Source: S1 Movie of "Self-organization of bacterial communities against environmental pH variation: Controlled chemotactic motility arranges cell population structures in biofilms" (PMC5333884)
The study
The authors grow colonies of wild-type B. subtilis strain OG-01 from vegetative (growing-phase) cells on peptone agar plates, normally hard agar (1%) at 35°C. They vary pH and peptone concentration, compare colony growth with a mathematical model, and measure motility separately with a capillary assay in liquid.

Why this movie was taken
To look by microscope at the cells near the boundary of a growing colony at pH 7.4. A companion movie shows a colony at pH 7.0. It is a single panel. No fluorescent marker or stain is mentioned, so colours and brightness appear to be only optical contrast and do not report any molecule. The paper does not give the microscopy mode, magnification, peptone level, colony age, frame interval or duration for this movie. The frames carry no clock, scale bar or labels, so real speeds and sizes cannot be read from it.

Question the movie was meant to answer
What do the cells near the colony boundary do over the recording, and does their behaviour differ from place to place?

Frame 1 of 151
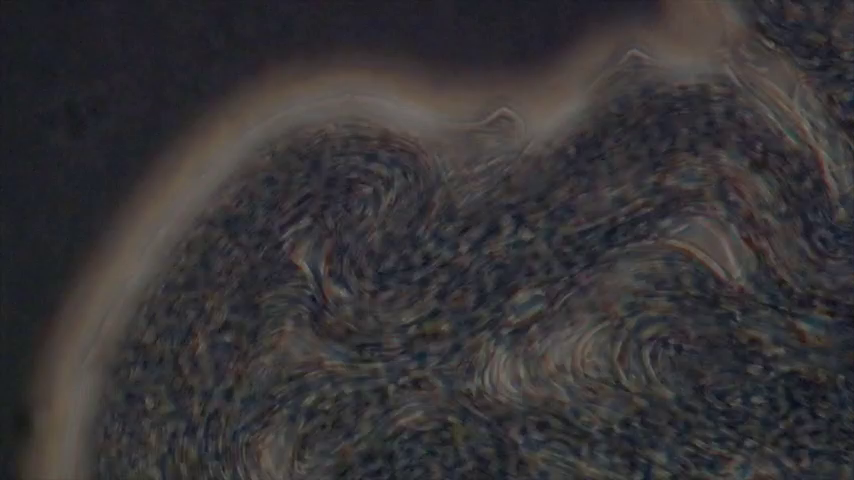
A *Bacillus subtilis* colony occupies the peptone agar, with cell-free agar outside and a crowded, probably thin layer of rod-shaped bacteria inside. The cells feed on peptone diffusing through the agar, elongate and divide. From other work, they can occur as single rods, driven by flagella whose motors run largely on proton flow, or as non-motile chains that stay joined after division. On agar, flagella work only where there is enough liquid around the cells, so a colony can advance by growth pressing on its margin, by swimming cells pushing at the edge of their own wet film, or both. pH could affect growth and motility separately; this movie asks what cells near the margin do at pH 7.4.

At the start, the colony has a smooth, lobed front with a notch between lobes. The bright rim is probably partly an optical halo at the sloping edge of the film, so it need not be a distinct cell layer. Behind it, densely packed cells form short-grained areas beside curved, whorl-like bands. Such bands can come from swimming cells that swirl, but also from growth alone: non-swimming chains of a laboratory strain buckle on agar into aligned, curved domains [PMC6533293]. Fine strands, possibly cell chains, lie along the rim at the notch, and a thicker bundle of strands flanks a paler gap beside the neighbouring lobe. One frame cannot separate flow from static alignment, so motion remains to be tested.

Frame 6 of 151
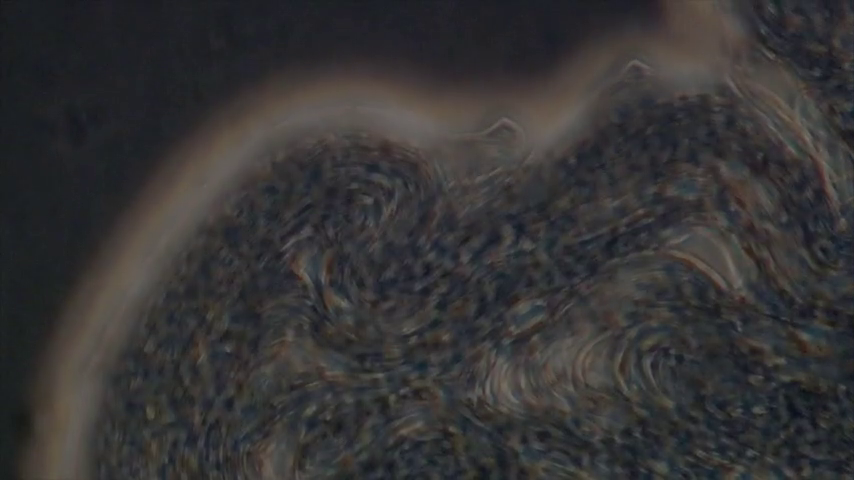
Almost all the crowded cells keep their places over these few frames. Once the steady movement of the whole field is allowed for, the short dark and light grains inside the lobe, the whorl behind its front, the stacked arcs deeper in and the pale wedge can all be matched from start to finish. The cells are therefore neither swirling nor exchanging neighbours here. This fits rods or unseparated chains held by their neighbours or short of free liquid, so that any flagellar thrust gives no displacement; whether they have working flagella is not shown.

The exception is the pale gap beside the strand bundle on the neighbouring lobe. A few bright specks, about the size of the surrounding grains, lie in it at first and are gone by the end. They may be single cells moving through liquid or out of focus, but this is too brief to decide.

The margin, the notch and the fine strands along the rim keep their shape, so neither growth nor film spreading visibly advances the colony.

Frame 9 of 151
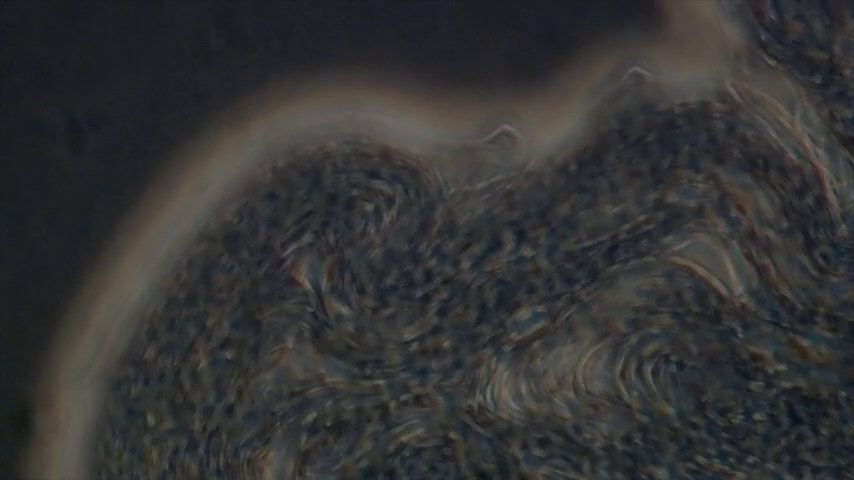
The crowded cells hold still over these three frames, in the short-grained areas as firmly as in the whorl. The whorl's curved streaks, its bright centre and the oblique streaks beside the forked patch can be matched throughout, and so can the dark grains between the whorl and the rim. The field moves as a whole during this time, and the cells simply move with it.

Such stillness argues against a flagella-driven vortex, in which cells should visibly change places, although three frames of unknown duration are a short test. Curved alignment without flow can form when growing chains bend and buckle in a crowd [PMC6533293], so a whorl shape alone does not show rotation. Whether these streaks are chains or aligned single rods cannot be resolved.

The margin, the notch and its strands have not moved relative to the cells behind them, so there is still no visible advance.

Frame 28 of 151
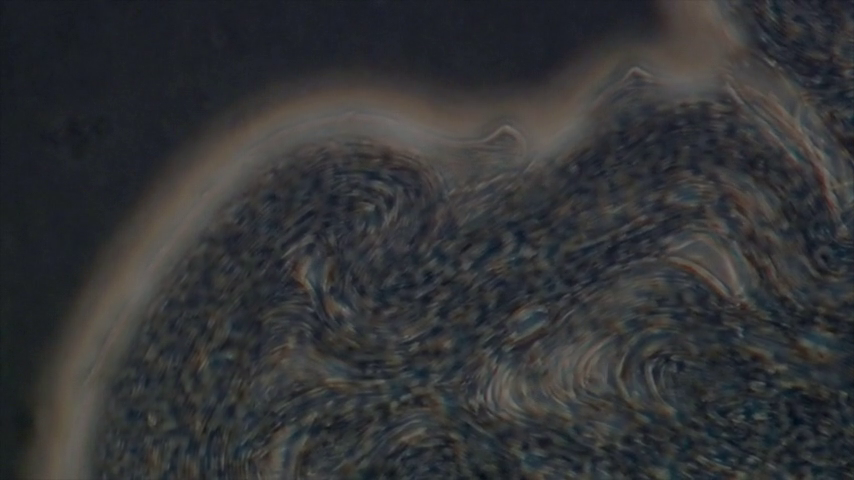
The crowded cells stay locked in place over this longer interval, while small movements appear inside a few paler patches. The whorl's nested streaks and bright centre, the short grains around them and the wedge can all be matched individually. Steadily circulating swimmers might preserve the whorl's outline, but they would replace its bars, so cells or chains wedged against their neighbours are the likelier explanation.

The paler patches behave differently. In the gap beside the strand bundle, a short bright speck appears and changes position late in the interval. A dark spot gathers at the head of the smooth interior of the forked patch, and fine detail also changes in a clearer space between the stacked arcs and below the forked patch. These are probably cells or short chain ends with enough liquid to move, although depth changes could make a cell appear or fade without travelling.

The front has not advanced, and the notch strand keeps its shape. Fine lines inside the rim become clearer, perhaps through a small focus change.

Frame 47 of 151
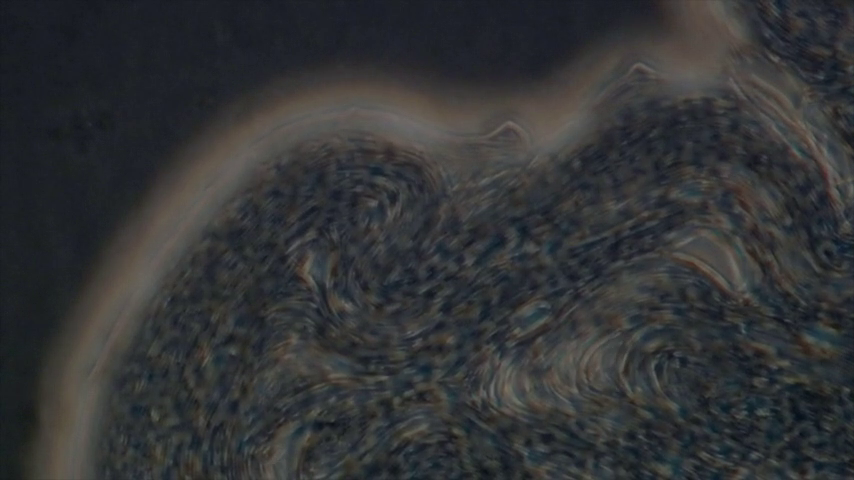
A flexible strand comes away from the strand bundle on the neighbouring lobe, the clearest movement so far. It first lies close against the bundle; a short bright speck beside it shifts within the gap, and then the strand stands out as a separate curved line, still joined at its inner end. It is several grains long, so it is probably a cell chain or a file of aligned cells with liquid around it. Flagella, flow in the liquid or release of elastic bending could each move it, and the frames do not say which.

A few grains away the crowded cells do not move. Every part of the whorl, the short-grained areas and the wedge keep their pattern, so free movement is confined to small cell-poor spaces. The dark spot at the head of the forked patch strengthens and then weakens, and detail in the clear space between the stacked arcs keeps changing, as expected if cells also move there.

The notch strand keeps its peaked shape, and the front shows no advance. Local movement inside is not pushing the margin outward.

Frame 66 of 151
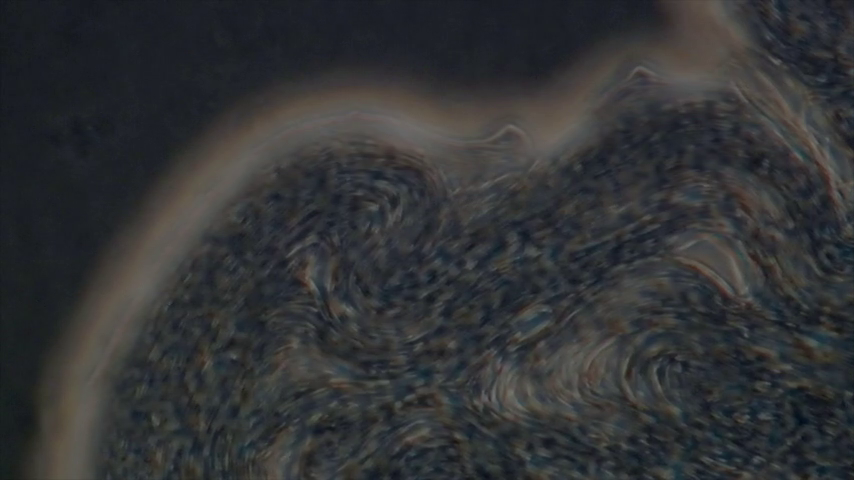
The freed strand beside the bundle swings farther across its pale gap, while the crowd around it stays put. Its inner end remains at the junction with the neighbouring strands and its outer part moves away from the bundle, so it behaves like a flexible chain or file of cells anchored at one end. The liquid in the gap probably gives it room to bend; whether cells in it swim, or are carried by fluid, cannot be told.

The clear space between the stacked arcs also changes its fine detail repeatedly, with short lines appearing at different angles, as small groups of rods might do when turning there. The bright borders around it stay where they are.

Between the rim and the forked patch, by contrast, the dark grains keep the same neighbours, and the whorl keeps each of its bars. Movement and stillness therefore lie side by side, separated by only a few grains. The notch strand holds its shape, and the front has not measurably advanced.

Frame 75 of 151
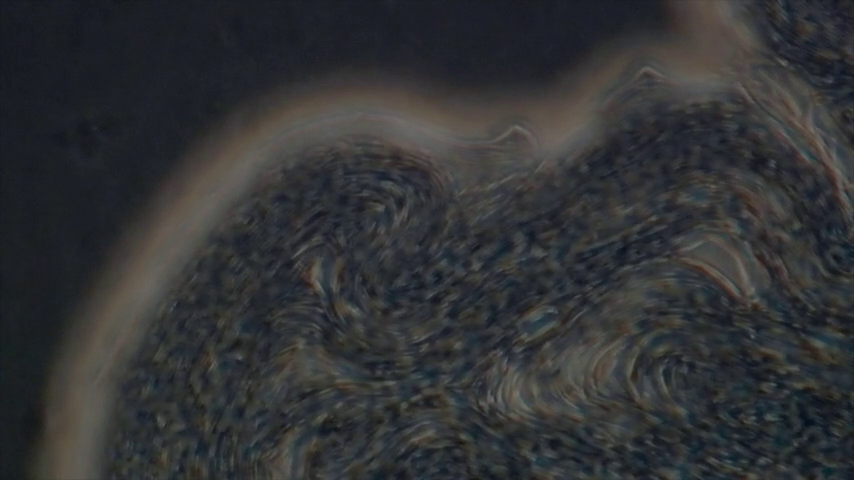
The cells just inside the lobe's outer flank hold their neighbours over this interval. Individual dark clusters and bright specks among the short grains keep the same spacing from each other and from the rim. Cells here are therefore probably packed tightly or short of free liquid, so that any flagellar thrust produces little displacement. The whorl's bars hold equally well, so aligned and disordered cells are equally immobile.

Movement continues only in the clearer spaces. Beside the strand bundle, the freed strand stands toward the far side of the gap and additional fine lines appear near its outer end. Detail between two of the stacked arcs also changes a little. The nearby wedge is just as smooth but shows no movement inside, so a pale space is not always an active one; it may lack cells, or hold matrix instead of liquid.

Rim, notch strand, wedge and marks on the bare agar all shift together, which is movement of the field rather than of cells; relative to the agar the colony has not advanced.

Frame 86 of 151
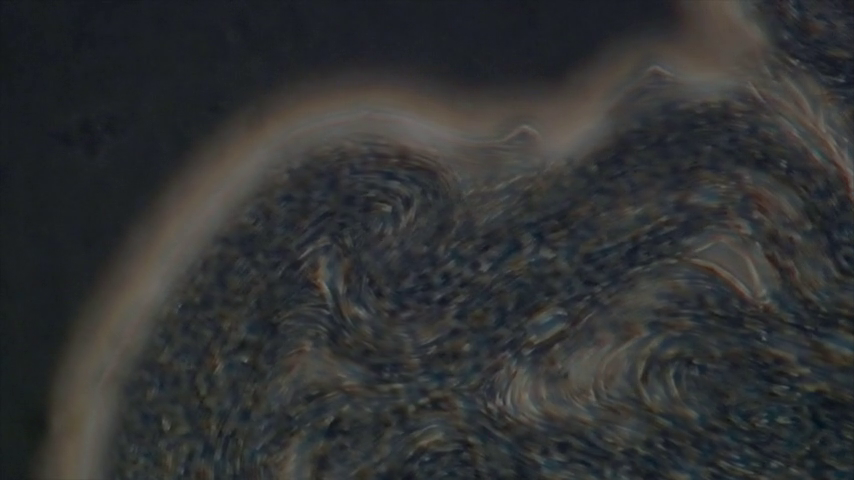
The crowded cells again keep their arrangement, and the only movement lies in the small clearer spaces. The whorl's bars, the short grains along the flank and the main stacked arcs keep their relative positions. The picture enlarges by about one percent and softens during this interval, which makes the arcs look more open and the whorl fuller without any cell having changed place.

Beside the strand bundle, the freed strand now curves along the far side of the gap, and the finer lines near its outer end are rearranged. It has thus remained displaced rather than springing straight back to the bundle, which a chain relaxing from a single bend would not need to do; continuing flow or self-propelled cells could hold it there, or it may have touched and stuck to the far border.

The forked patch, wedge and notch strand persist. Wedge, whorl, rim and agar marks scale and shift together, so the margin has not advanced over the agar.

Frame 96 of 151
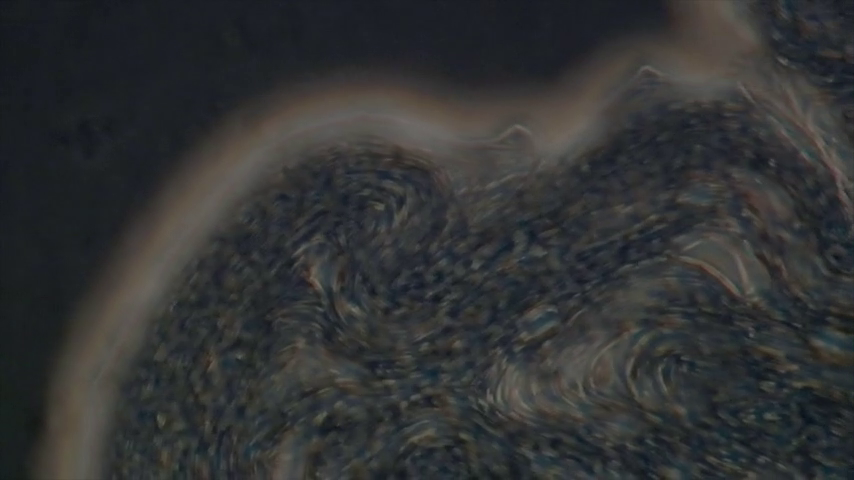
The crowd holds its arrangement while the strand in the pale gap keeps changing position. The strand now stands more steeply against the far side of the gap, away from the bundle, and the finer lines near it have changed. This continued movement over many frames makes a lasting pocket of liquid with free cells or chains more likely than one isolated slip.

The wedge deeper in the colony is smooth between two bright curved edges and stays without grains, and the aligned cells leading past its tip keep their pattern. Chains or a liquid edge may border it, but nothing is seen moving in or past it. The small curl near the strand bundle keeps its ring-like form and may be a tiny whorl of aligned cells.

The whorl beneath the lobe's front keeps its nested bars. The picture shrinks by about one percent and is softer than before, which alters how tight the rings look without rearranging them. The margin still has not advanced over the agar.

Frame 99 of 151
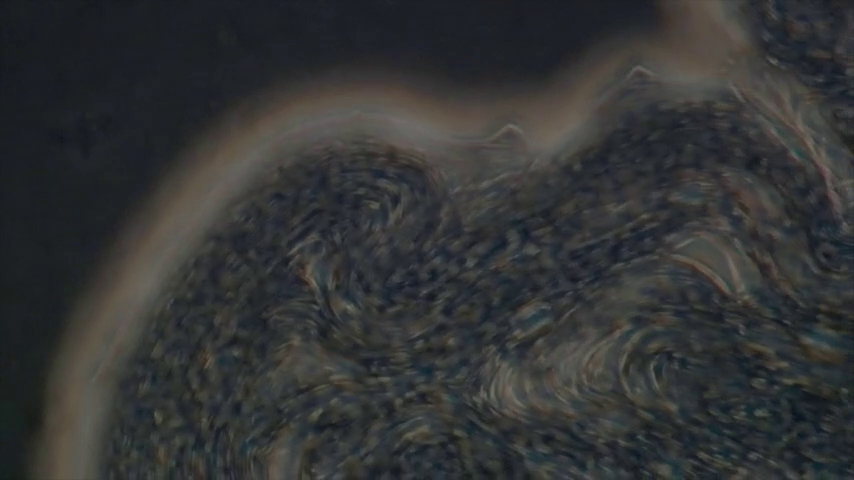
The crowded cells near the margin show no rearrangement over these three frames. The wedge keeps its smooth interior and two curved borders, and the dark aligned cells leading past its tip keep the same pattern. The small curl near the strand bundle also persists, so it is a lasting structure, perhaps a tiny whorl of aligned cells.

Only in the clearer spaces does anything change. The strand in the gap beside the bundle gives way to fainter lines at a slightly different angle, and fine detail shifts in the space between two stacked arcs. Free cells or loose chains probably move there even over this brief time.

The rest of the field moves in one direction and shrinks by about one percent, and the cells of the whorl, flank and arcs follow that change together. A picture merely held over by compression would not follow it, so the stillness of these cells is probably real. The front does not advance relative to the structures behind it.

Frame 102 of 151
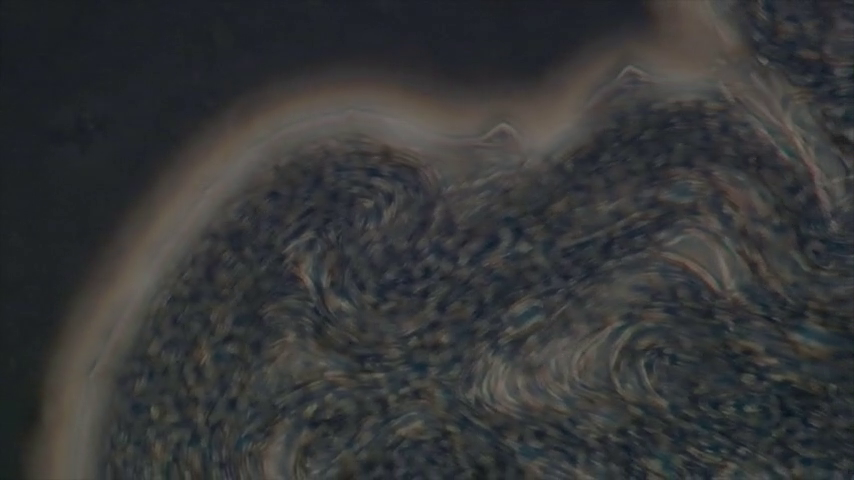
The crowded cells near the margin again show no rearrangement over these three frames. The wedge keeps its smooth interior and both curved borders, and the small curl near the strand bundle persists, so both are lasting features of the packed layer. The whorl, forked patch and short grains keep their positions relative to each other, with only a slight softening of the picture.

In the pale gap beside the bundle, the faint lines give way to a brighter, steep strand, so that cells or chains there are still changing position or depth. This small space therefore remains mobile while the packed cells a few grains away do not.

The notch strand, wedge, strand bundle and stacked arcs move the same way, as do the marks on bare agar, and the whole picture shrinks slightly. That is movement and rescaling of the field, so the packed cells are not migrating and the front has not advanced over the agar.

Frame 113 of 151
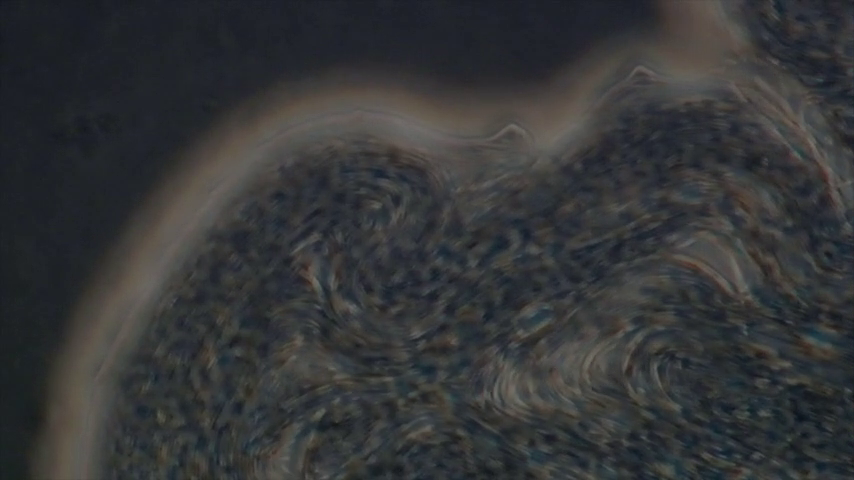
The strand in the pale gap changes its angle again, while the whorl and the crowded cells around it keep their arrangement. It stood steeply across the gap at first and now lies more nearly parallel to the bundle, though still separate from it. A strand that swings both away from and back toward the bundle is not simply being pushed outward by growth; it is probably a loose chain or file of cells turned by swimming, by flow, or by passing cells. It could also be a different strand from the earlier one, since it was not followed in every position.

Fine detail between two stacked arcs changes as well, inside borders that stay put.

The whorl beneath the lobe's front keeps its bars and bright centre, and the band between the wedge and the rim keeps its grains; the picture only enlarges by about one percent and softens. The wedge, curl, forked patch and notch strand persist, and the rim shifts only with them, so the margin shows no advance.

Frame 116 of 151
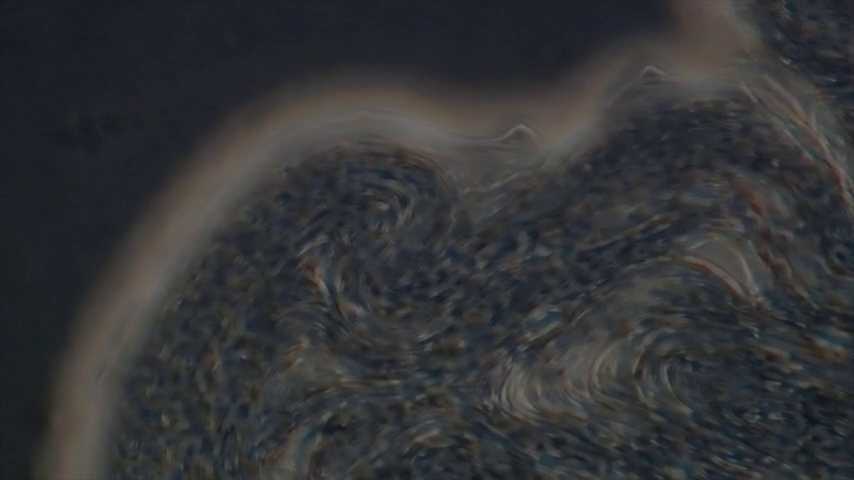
The colony near its margin shows no reorganisation over these three frames. The whorl beneath the lobe's front keeps its ring and bright centre, and the grains around it keep their neighbours. The packed cells behave as one sheet, with no sign of circulation.

Even the mobile spaces are quiet: the strand in the pale gap stays separate from the bundle at nearly the same angle, and the space between the stacked arcs changes little. Movement there is therefore uneven in time, which could mean that cells pass through in bouts or simply that this interval is short.

The wedge keeps its smooth interior and curved borders, with the same dark bands of aligned cells around it, and the neighbouring curl and strand bundle persist. These structures, the rim and the notch strand shift the same way as the picture enlarges slightly, which is field movement rather than migration, and the front does not advance relative to them.

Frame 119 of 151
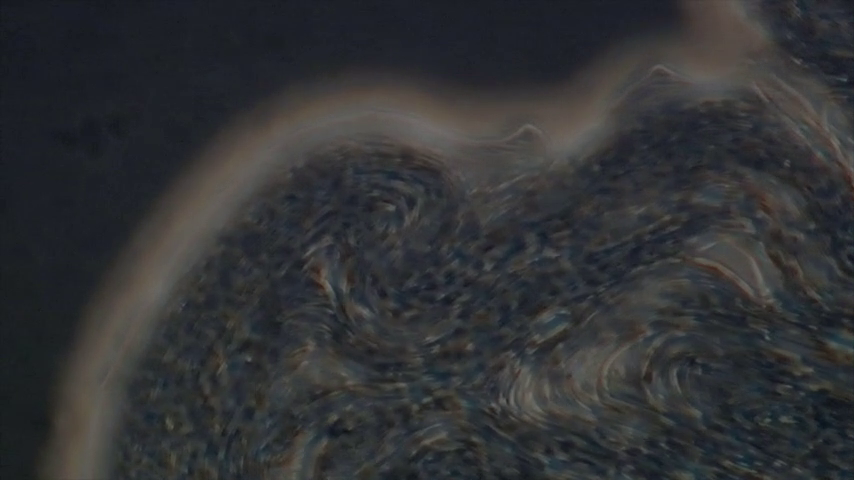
The colony near its margin again shows no reorganisation of its packed cells. The whorl beneath the lobe's front keeps its ring, and the oblique streaks of the forked patch stay in register beside it. Cells circulating along the ring would have to replace one another bar for bar, which is unlikely, so the whorl is probably a fixed pattern of bent or aligned cells.

The wedge stays smooth inside and keeps its curved borders, with no sign of the crowded rods next to it filling the space. Whatever bounds it, perhaps chains or a liquid edge, is stable on this timescale. The strand in the gap beside the bundle shifts only slightly.

The wedge, a bright speck among the short grains, the strand bundle and the notch strand shift the same way, most simply as movement and slight enlargement of the field. The notch strand looks a little softer, as does the rest of the picture. The front keeps its place relative to the structures behind it, so there is no visible advance.

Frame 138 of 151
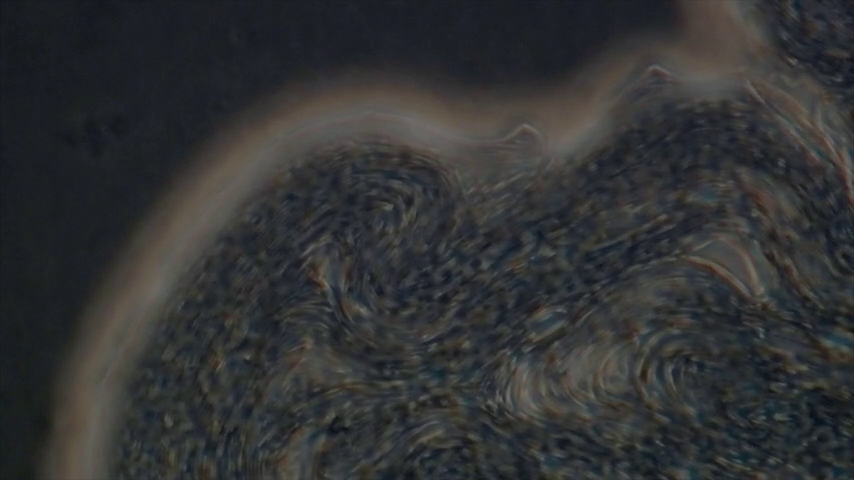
The packed cells keep their arrangement, and the pale gap beside the strand bundle is where cells move. The separate strand that stood in it fades from view, a short bright speck appears, and a wavy line lies across the outer part of the gap by the end. The wavy shape suggests a flexible chain or several rods end to end, bent more than the earlier strand; it need not be the same object. Such bending requires free space and probably liquid, but the force may come from flagella, flow or stored bending.

The clear space between two stacked arcs also has new fine lines within the same borders.

A few grains away the whorl keeps its ring and bars, and the grains in the band between the wedge and the rim keep their positions. They look sharper because the picture comes back into focus and shrinks slightly. The curl near the bundle looks more ring-like for the same reason. The wedge remains unfilled, the forked patch and notch strand persist, and the front shows no visible advance.

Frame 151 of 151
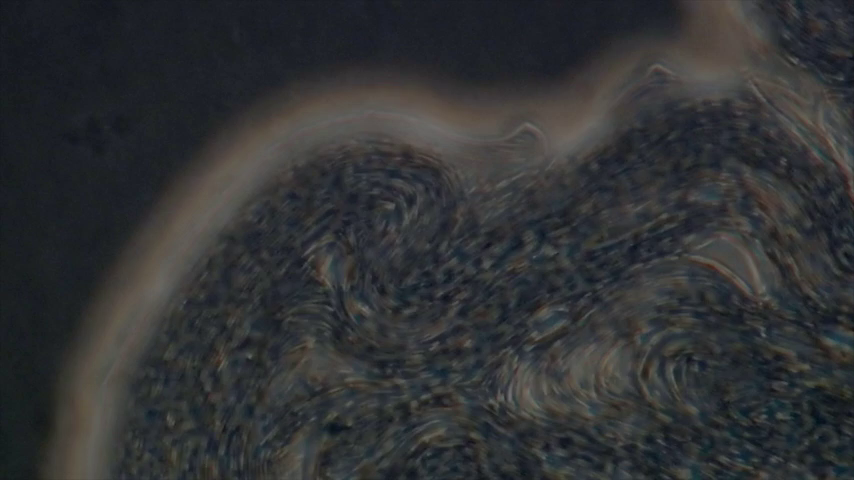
The colony ends the recording with its packed cells where they were and only a few clearer spaces in motion. In the gap beside the strand bundle, the wavy line is replaced by a longer strand that curves away from the bundle and bends back like a hook. Slight changes also continue in the smooth interior of the forked patch. Cells or loose chains there evidently have room to bend and move.

Along the lobe's outer flank, the dark clusters and bright specks match from start to finish, apart from a slight sharpening of the picture at the last frame. The whorl's bars match equally well and have turned by less than about two degrees since early in the recording. This fits a tightly packed or liquid-poor layer of non-swimming cells or chains, whether aligned or not.

The margin and the notch strand have not moved relative to the cells behind them. Behaviour thus does differ from place to place, but as rare mobile pockets in an immobile crowd. Whether flagella drive that motion, and how pH 7.4 affects it, cannot be settled from this movie alone.

